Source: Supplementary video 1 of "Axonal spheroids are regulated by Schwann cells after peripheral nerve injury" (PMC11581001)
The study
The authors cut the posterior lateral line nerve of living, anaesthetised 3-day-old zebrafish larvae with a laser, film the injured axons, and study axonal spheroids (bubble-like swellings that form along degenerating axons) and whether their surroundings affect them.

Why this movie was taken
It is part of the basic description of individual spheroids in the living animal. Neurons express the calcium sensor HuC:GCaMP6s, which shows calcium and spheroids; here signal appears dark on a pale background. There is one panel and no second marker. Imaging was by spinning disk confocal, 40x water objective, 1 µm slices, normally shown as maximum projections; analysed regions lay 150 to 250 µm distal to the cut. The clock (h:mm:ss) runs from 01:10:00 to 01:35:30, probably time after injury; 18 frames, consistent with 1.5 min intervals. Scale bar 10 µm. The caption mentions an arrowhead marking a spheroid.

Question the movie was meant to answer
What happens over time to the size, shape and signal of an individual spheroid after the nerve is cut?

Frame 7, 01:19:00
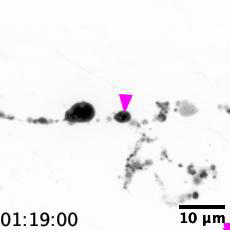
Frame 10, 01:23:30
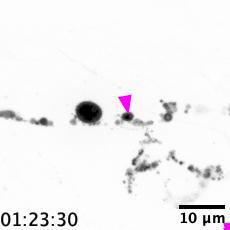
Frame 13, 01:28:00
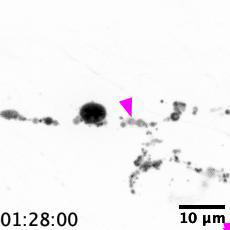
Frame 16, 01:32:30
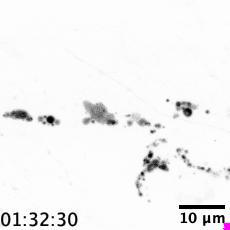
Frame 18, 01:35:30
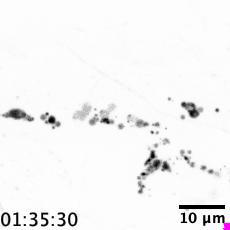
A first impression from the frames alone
A paling spheroid is stretched into a dumbbell and split while the dense vesicles beside it hardly move. Seen: after paling, the round body becomes angular, extends a lobe joined by a narrow bridge, and is in two irregular pieces by 01:35:30. Adjacent dense vesicles stay nearly in place. Known: membrane tension makes a sealed passive body round up, and leukocytes help remove this nerve's debris (PMC3780720). Inference: a local force probably acts on the remnant, from an unlabelled Schwann cell, leukocyte or skin cell. Signal loss comes first, so mechanical clearance might be selective for leaky fragments.

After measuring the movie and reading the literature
A fading nerve bubble stretches and splits
In one recording of a cut zebrafish nerve, one large bubble-like swelling on a dying axon fades and is drawn out into two pieces within a few minutes; what draws it out was not visible, and the event is a variant of the swelling breakdown that the authors already report.

The cause of this event is untested. There is no marker for other cells in the movie, and none of the five other movies opened repeats the sequence.

After a nerve is cut, severed axons swell into spheroids. The authors describe three endings: shrinking, breakdown and uniform fading. The first reader noticed the largest spheroid in this movie, not the one the arrowhead marks.

The event is real, as a single case. Between frames 15 and 17 the body's aspect ratio rises from 1.28 to 3.25 and solidity falls from 0.97 to 0.79; at frame 18 it is two pieces. The left edge moves 3.0-3.9 µm relative to three tissue references in 4.5 min, against the drift. The last step is seen in projection only, and a dim bridge could remain. Fading comes first: the median falls from 216 to 150 by frame 15, before measured elongation. By eye the outline looks angular a frame earlier, which the shape measures do not confirm. The vesicles at its feet are not still: they shift about 0.9-1.7 µm each, toward each other, less than the lobe.

It is not a general rule. Of six fading or pale bodies followed by eye, one split this way: one of three here, none of two in media-4, none of one in the Schwann-ablated media-7. The comparison movies have 5-min intervals and could miss it. Media-2 and media-3 are the same recording. Still-bright spheroids are reshaped too, so there is no support for clearance that selects leaky bodies.

For the cause, reshaping by a neighbouring cell is the likeliest (0.5), a Schwann cell the leading candidate (0.35). Schwann cells cover most spheroid surface, and breakdown is virtually absent in glia-free culture. Against this, much shrinking and breakdown survives Schwann ablation, and the two media-4 bodies beside Schwann cells did not split. Passive collapse of a leaky body (0.3) is a serious rival: the reader's tension argument needs a sealed body, while a leaky one need not round up.

The source paper partly has it. Figure 2a is this recording, but crops to the small spheroid and stops at 1:31, before the stretch. Supplementary Figure 3b shows another spheroid fragmenting in two, and the Discussion already proposes trogocytosis, disassembly and engulfment. Figures 1 and 7 and four supplements were not opened, and no calls remain. Leukocyte and glial clearance of debris and spheroid rupture are known. What is left as new is one example of fading followed by splitting in the same spheroid.

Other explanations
1) Passive collapse of a leaky body squeezed by surrounding tissue (0.3). For: fading comes before elongation; rupture and dye entry known in culture. A leaky body need not round up. Against: directed lobe movement against drift. 2) Two swellings pressed together that part again (0.1). For: the sphere formed from a two-lobed body (supplied frames 4-7). Against: no internal border at f15-16. 3) Projection, focus or threshold effect (0.1), mainly for the final split: a bridge too dim to see would look like separation. Against for the stretching: lobe displacement. Leukocyte or skin cell as the actor is inside the 0.5; leukocytes do clear this nerve's debris, but no cell outline was seen at x10 gain, which cannot exclude an unlabelled one.

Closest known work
Nearest: PMC11581001, the source (opened). Same: nerve, injury, fragmentation of a spheroid into pieces, Schwann-cell influence. Different: fading and breakdown are scored as separate fates; this large body is not described. Left as new: a single example in which fading runs into stretching and splitting. PMC3780720 (opened): leukocytes needed for timely debris clearance in this nerve; Schwann cells affect fragment number; no single-spheroid splitting in passages read. PMC4109997 (opened): peripheral glia and macrophages take up debris of dying zebrafish sensory axons; chemical ablation. PMC7508847 (opened): spheroids become permeable and rupture in culture without glia. PMC6214901 (not opened; search listing only): phosphatidylserine as engulfment marker.

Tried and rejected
Whole-frame registration gave about zero shift, probably locked on static labels; tracked structures used instead. x10 gain for a cell outline: compression blocks and a faint oblique fibre only. Automatic shape of the media-7 pale body failed because of its neighbour; visual reading only. My first draft said that angular outline and fading start together and that display saturation hides onset; the shape measures and a median of 216 before the drop do not support that strongly, so it is withdrawn. My first lobe displacement used a moving vesicle as reference; replaced. Schwann-cell gaps around pale bodies in media-4 are from projections and may only mean displaced cytoplasm, so they show proximity, not pulling.

